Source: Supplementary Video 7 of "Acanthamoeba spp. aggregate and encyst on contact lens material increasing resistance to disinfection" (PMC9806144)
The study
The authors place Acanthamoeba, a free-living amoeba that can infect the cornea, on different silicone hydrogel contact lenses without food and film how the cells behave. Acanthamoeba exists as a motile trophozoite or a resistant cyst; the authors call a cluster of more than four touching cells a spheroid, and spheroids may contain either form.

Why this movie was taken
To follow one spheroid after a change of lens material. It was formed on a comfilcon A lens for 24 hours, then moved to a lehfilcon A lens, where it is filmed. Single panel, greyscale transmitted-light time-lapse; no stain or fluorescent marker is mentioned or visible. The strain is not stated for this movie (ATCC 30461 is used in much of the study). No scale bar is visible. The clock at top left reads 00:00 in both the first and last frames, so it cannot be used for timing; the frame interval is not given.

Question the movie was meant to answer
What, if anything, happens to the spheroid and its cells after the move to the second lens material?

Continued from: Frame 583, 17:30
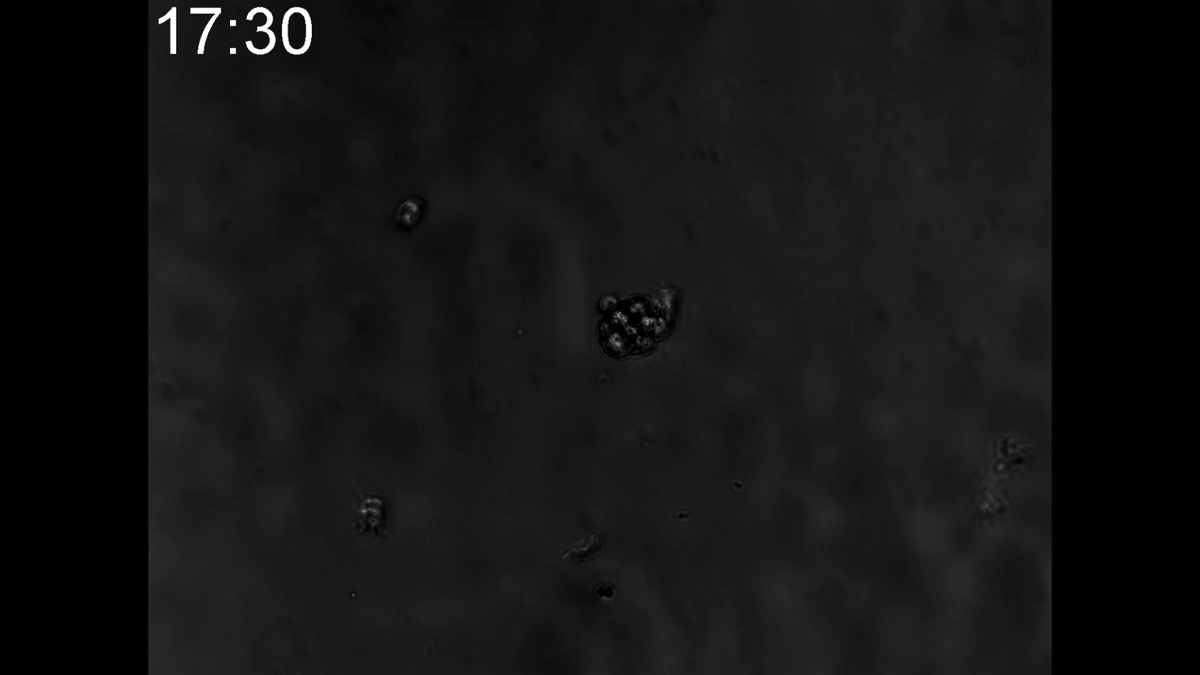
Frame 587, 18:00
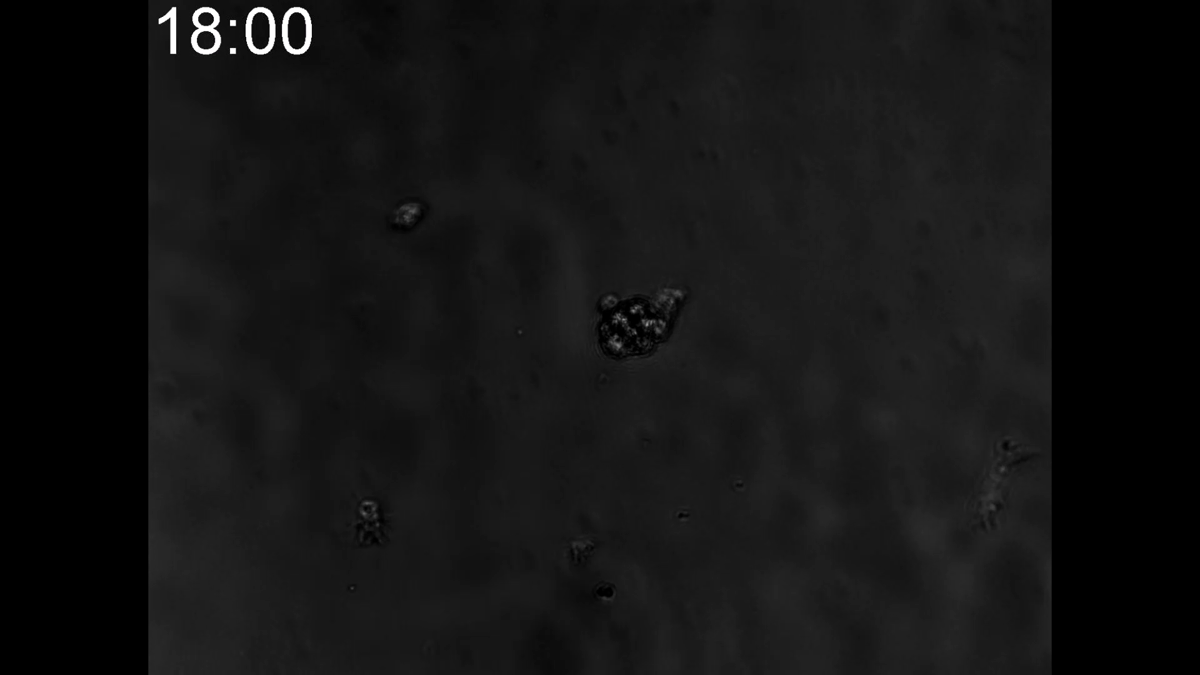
The tug-of-war continues: the flank trophozoite reaches slightly farther from the remnant as a grainy, tapered lobe, but its broad base still joins its neighbours, so traction has not yet beaten adhesion. The attached sphere stays put. The rosette's units look less sharply separate than at 17:30, perhaps through a small focus change, so their smooth outlines are weaker evidence for cysts than I suggested.

The cell that looked two-lobed is now one long, continuous body with spiny processes at its ends. This favours extreme stretching of a single trophozoite over division, although two cells lying end to end remain possible.

The compact oval tilts and becomes grainier with a less even edge; it may still be remodelling its surface, and no cyst wall is visible. The spiny trophozoite lengthens, with acanthopodia around one end and a round clearing, perhaps its contractile vacuole, at the other. The small cell shortens, so it remains active.

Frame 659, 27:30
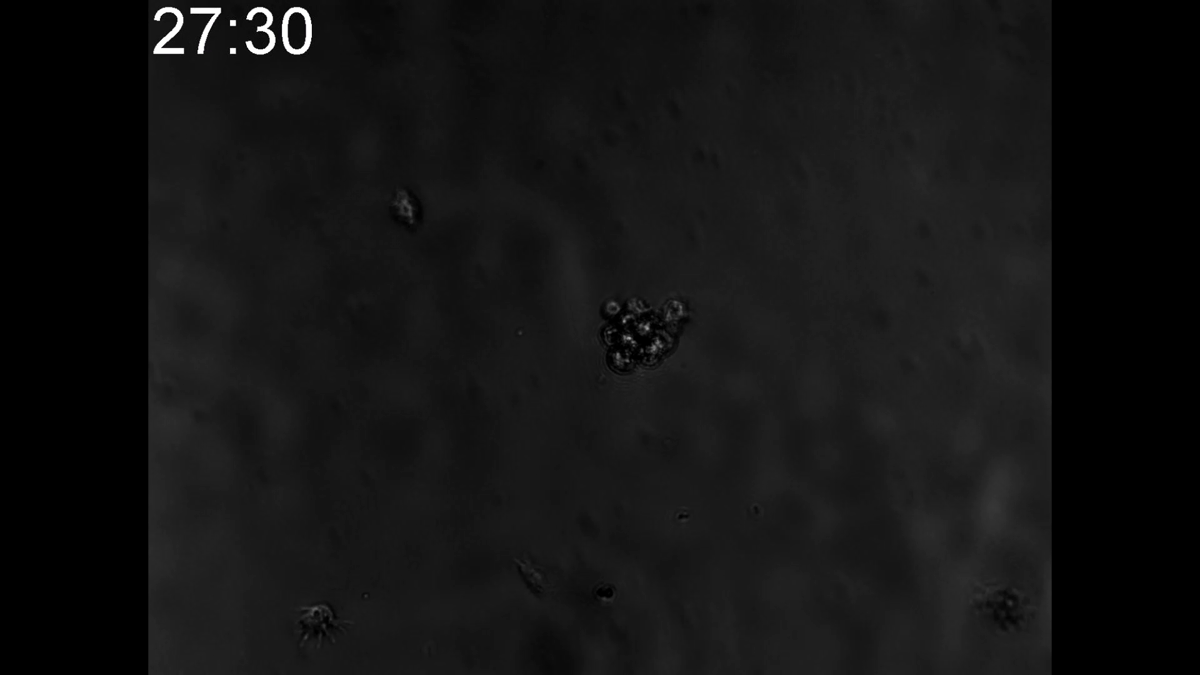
The tug-of-war over the flank trophozoite continues without an exit: it reaches outward at 19:00–19:30, shortens by 21:00, spreads raggedly at 22:30, pulls in again, then stretches farthest at about 26:30. By 27:30 it has drawn back into a compact, rounded body, still attached. If this is the same cell, as its position suggests, a motile trophozoite can come to resemble its rounded neighbours within a short time. A second member, between it and the attached sphere, pushes out a small ragged lobe from about 24:00 that keeps changing outline, so at least two cells in the remnant are still active. I therefore leaned too heavily on roundness as a sign of cysts. The other units are again distinct, with notches between them, perhaps because contacts are loosening or focus has shifted; no double wall is resolved.

The long cell near the field edge shortens into one body by 19:30 and crawls on as a unit, which strengthens extreme stretching over division. The compact oval barely travels but keeps changing outline, so it has not settled into a rigid cyst. The small cell and the spiny trophozoite keep crawling, the latter with acanthopodia fanned out.

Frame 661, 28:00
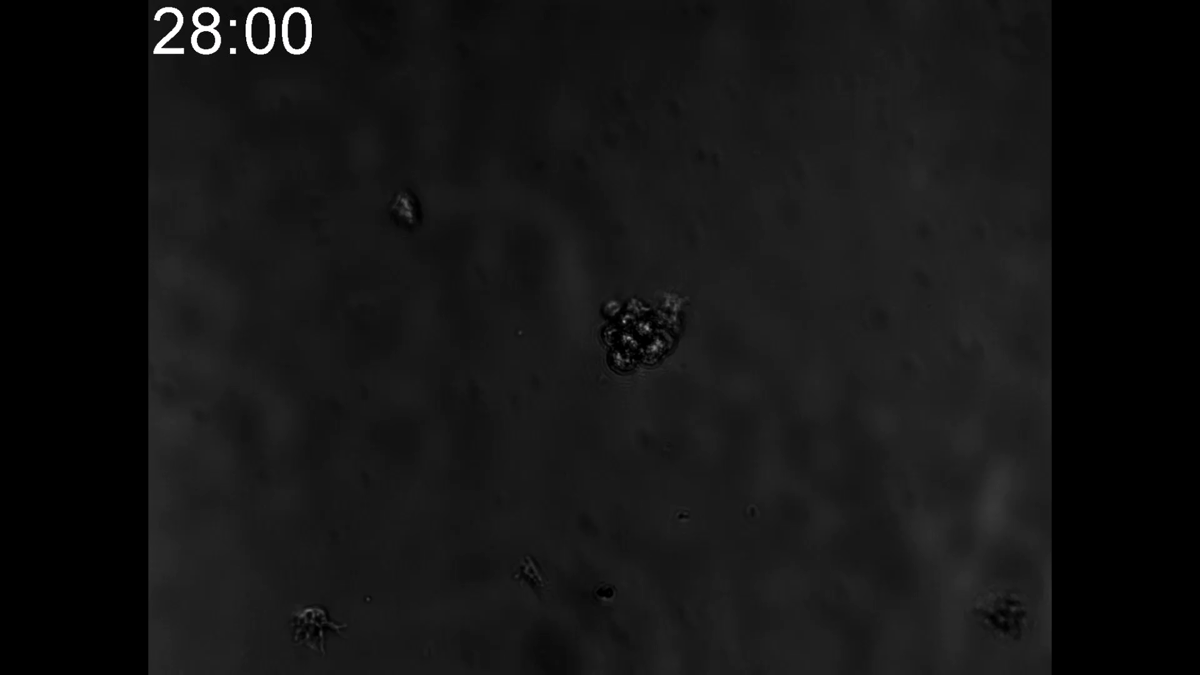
The flank trophozoite switches back from rounding to spreading, still attached to the remnant. Its smooth, compact outline at 27:30 has given way by 28:00 to a grainy, ragged lobe with fine projections at its outer edge. It probably relaxed its contracted cortex and restarted actin-driven protrusion. So quick a reversal argues against a cyst wall in this cell and supports my caution about reading roundness as encystment. The member between it and the attached sphere also keeps its ragged, lobed outline, as a second active trophozoite would. Neither settles what the remaining neighbours are: they and the attached sphere keep their positions and smooth outlines, with no double wall resolved.

The free trophozoites stay active with little net travel. The small cell broadens from a narrow form into a roughly triangular one with spines, and the spiny trophozoite rearranges its acanthopodia, some now longer. The trophozoite at the far edge also alters its ragged outline. The compact oval changes only slightly, so it could be resting or in early encystment.

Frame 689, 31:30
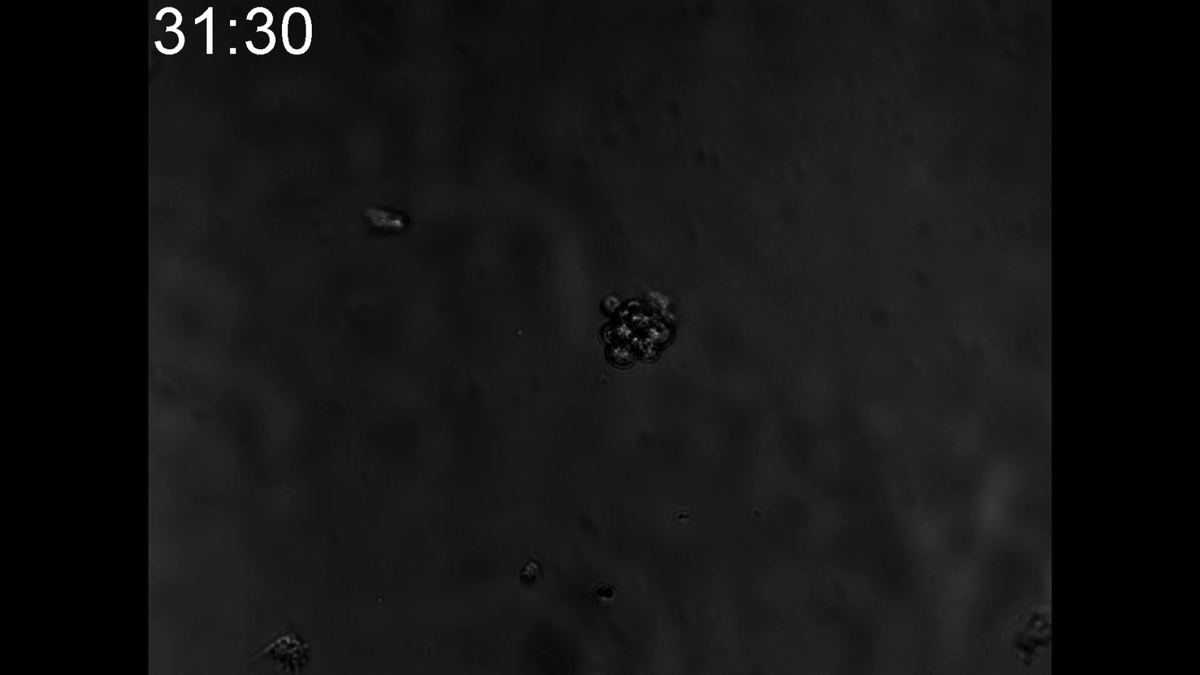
The compact oval trophozoite resumes crawling, so its long rest was a pause rather than encystment. It becomes roughly triangular by 28:30, pushes out a lobe on the side away from the remnant by 30:30, and by 31:30 is a stretched, slender cell that has moved that way. A rigid cyst wall would not allow this. Probably actin protrusion became polarised again after a spell of high cortical tension. This is the second free cell to round up and recover, which further weakens smooth roundness as a sign of cysts.

The flank trophozoite fails again to leave: it reaches out raggedly until about 29:00, then shortens by 30:30 into a grainy lobe against its neighbours. The ragged member beside the attached sphere draws in over the same spell and has a smooth, rounded outline by 31:30, so inside the remnant too an active cell can come to look like a quiet one. The other rosette units and the attached sphere hold their places, so they remain unidentified.

The spiny trophozoite narrows around 29:00–29:30, then fans out its acanthopodia again as it moves toward the field edge. The small cell rounds up without travelling far, and the far-edge trophozoite is starting to leave the field.

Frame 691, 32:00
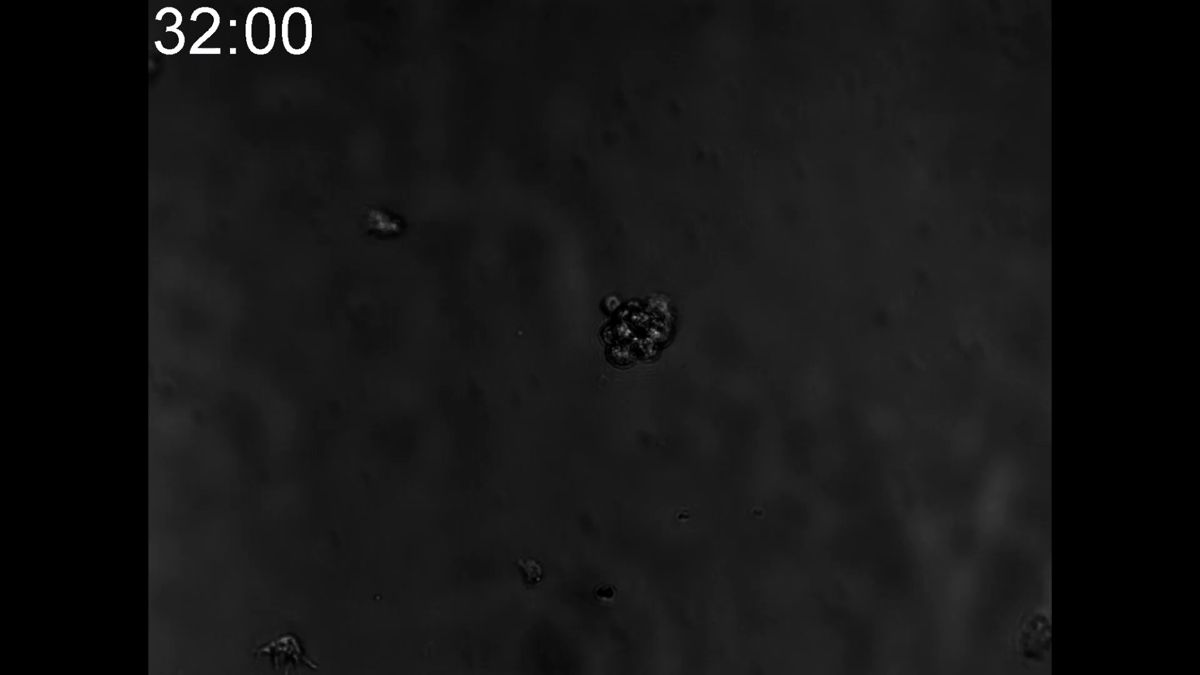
The remnant holds together through this short interval, while the free trophozoites remodel their surfaces more than they travel. The flank trophozoite stays a grainy lobe pressed against its neighbours, with a slightly smoother outer edge, so adhesion still restrains it. The other rosette units and the attached sphere keep their places, with no double wall resolved.

The cell that recovered from its compact oval shortens from a slender form into a broader, uneven body in almost the same place. Its revival therefore continues as a cycle of stretching and contraction, without sustained crawling yet. The spiny trophozoite spreads long acanthopodia to both sides, probably testing its grip in several directions, and the small cell turns from rounded to more angular, so its rounding was also brief.

A faint body appears at the upper field edge, near the clock, and may be a trophozoite entering, though too little of it shows to identify it.

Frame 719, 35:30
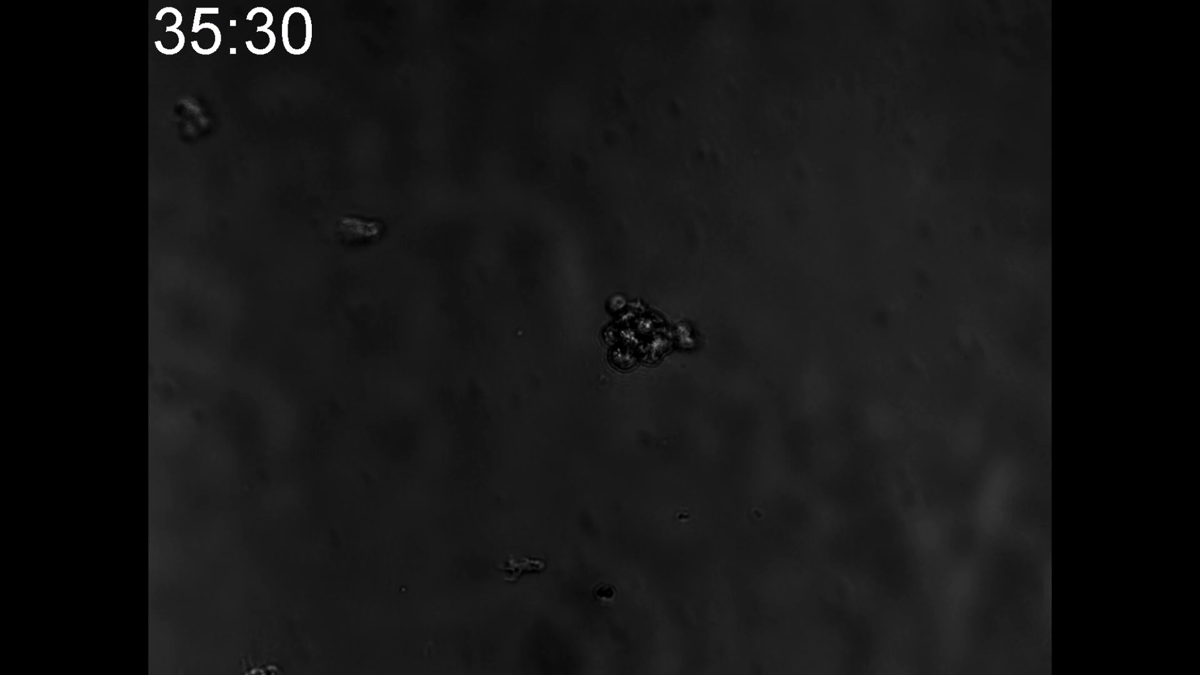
The flank trophozoite makes its strongest bid yet to leave the remnant, and by 35:30 only a short junction holds it. It stays pressed in until about 33:00, spreads a grainy, ragged lobe outward from 33:30 to 34:30, then swings along the edge away from the attached sphere. Its body now lies almost wholly outside, probably because traction on the lens has loosened most of its contacts; earlier retreats mean it could still be pulled back. The member beside the attached sphere becomes active again as well, raising a small spiny projection by about 35:00. The rest reads as a tight rosette of smooth, rounded units without visible spines. These could be cysts, encysting cells or packed trophozoites; no double wall is resolved.

The cell that recovered from its oval shape shortens around 33:00, then stretches and moves farther from the remnant, so its crawling has resumed. The small cell repeatedly extends slender processes and turns. The body at the upper edge enters as an irregular, shape-changing cell, probably a trophozoite. The far-edge cell leaves the field, and the spiny one is mostly out of it.

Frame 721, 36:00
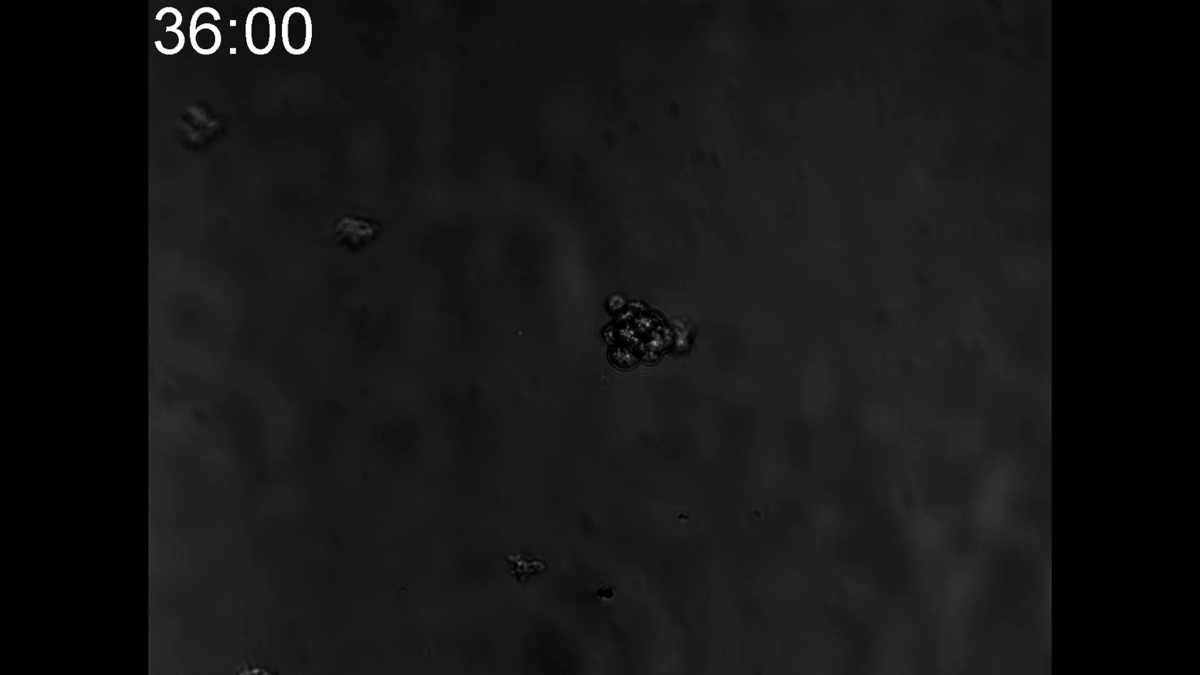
The flank trophozoite settles back against the remnant instead of completing its exit. At 35:30 it was a compact body on a short junction; by 36:00 it is a broader, grainier and less refractile lobe with a wider contact against its neighbours. It has probably flattened and re-spread on the lens, letting adhesion regain ground, though some of the fainter look could be a focus change. The member beside the attached sphere also withdraws its small projection, so both active cells quieten together, perhaps by chance. The other units and the attached sphere keep their places, with no visible spines or resolved double wall, so their identity stays open.

The free cells reshape more than they travel. The small cell shortens into a triangular form with several pointed processes, the trophozoite nearest the remnant on the upper side goes from a smooth wedge to an irregular, notched outline, and the one beyond it shifts slightly and changes shape. The spiny cell still partly shows at the lower edge.

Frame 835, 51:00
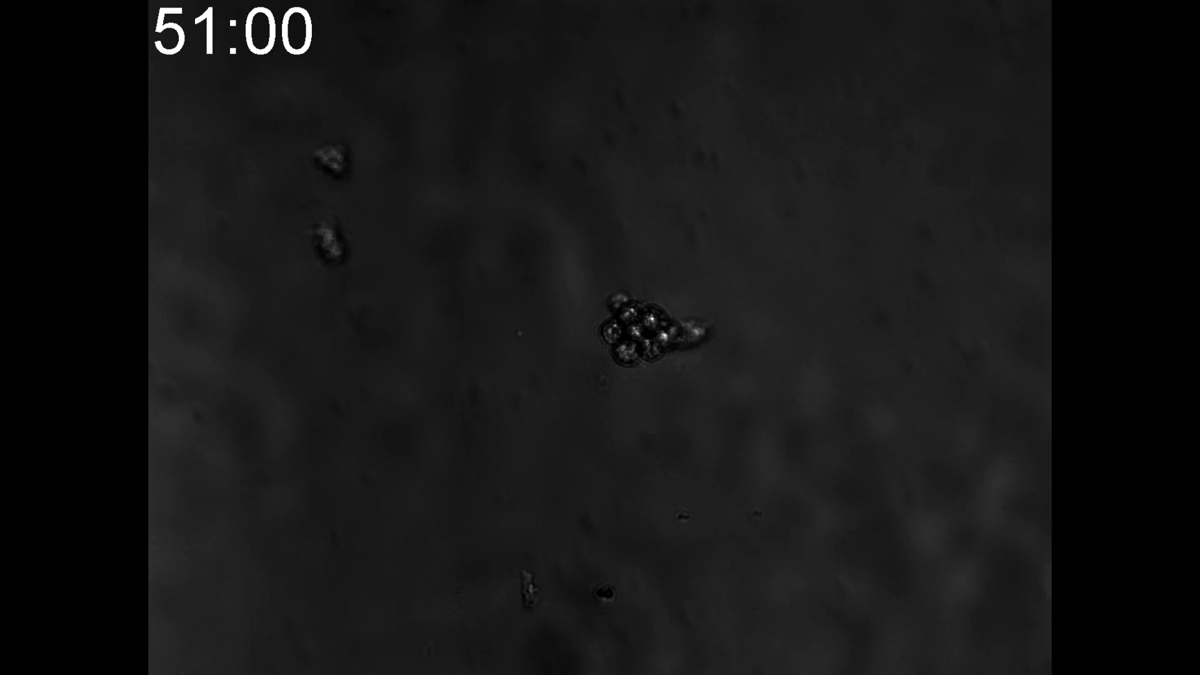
The flank trophozoite renews its tug-of-war with the remnant, ending in a long outward stretch but no release. It presses in as a smooth lobe at 38:30, slides along the edge and turns ragged by 41:00, reaches out at 42:30, shortens by about 45:00, reaches again at 47:30 and pulls in by 49:00. From 50:00 it extends into the tapered process seen at 51:00. Its protrusion keeps restarting, so adhesion at its rear is probably what holds it. Behind it, the rosette units become more distinct, with bright centres and smooth outlines. Slight loosening or a focus shift could explain this; with no double wall resolved, cysts remain only a possibility. The attached sphere stays in place.

Two free trophozoites on the opposite side approach by 41:00, swing past each other by about 46:00 and are separating at 51:00, so even a close meeting starts no new cluster. The small cell stretches at 38:30, compacts at 41:00 and lengthens again, remaining active with little net travel. The spiny cell at the lower edge crawls out of the field at about 38:30.

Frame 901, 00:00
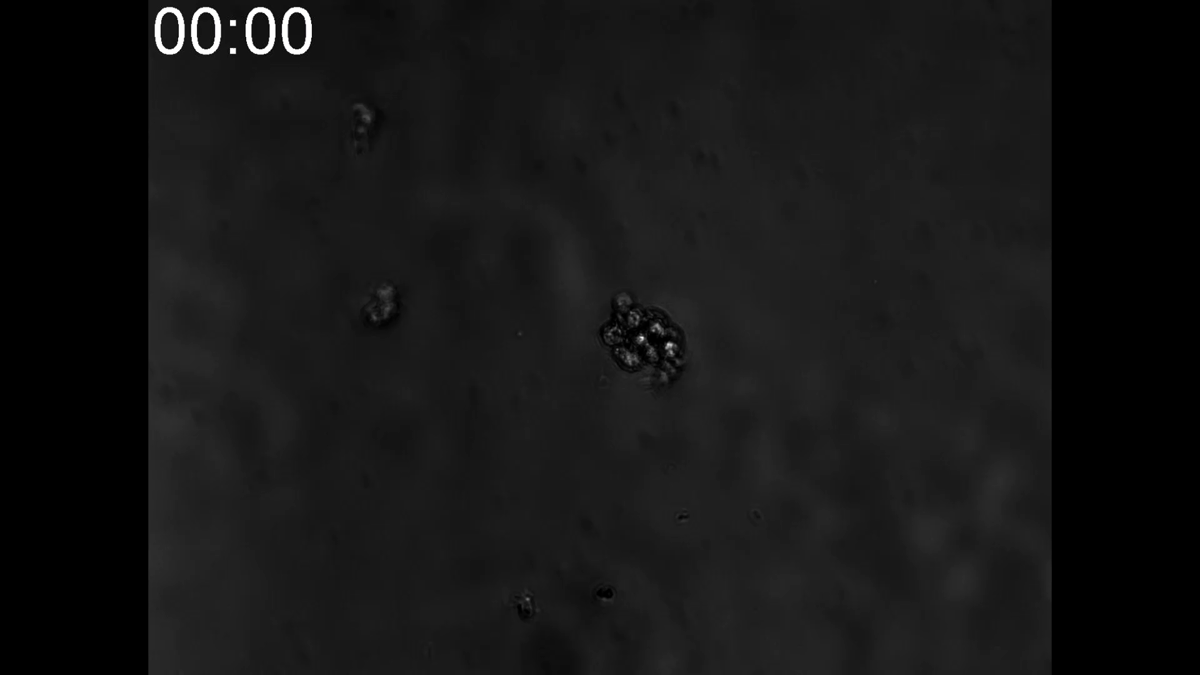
The flank trophozoite ends this bout by swinging along the remnant's edge and pulling back in. It shortens by about 51:30, reaches out raggedly again around 54:00, then turns away from the attached sphere into a spiny lobe by 57:00. By 00:00 it is tucked underneath, with a faint fringe that is probably its spread edge. The remnant now has a rounder, smoother flank on that side, while units on the opposite side and the attached sphere barely shift. The crawling cell may have dragged its neighbours, or those neighbours may be deformable trophozoites; no double wall is resolved.

The two free trophozoites keep separating. One stretches at 55:30, compacts by 58:00 and moves toward the remnant without reaching it. The small cell stretches at 52:30 and contracts repeatedly, with little net travel.

After the lens change, then, most of the spheroid has dispersed as motile cells, leaving a small adhesive remnant. Without a comfilcon A control, the cause remains open.

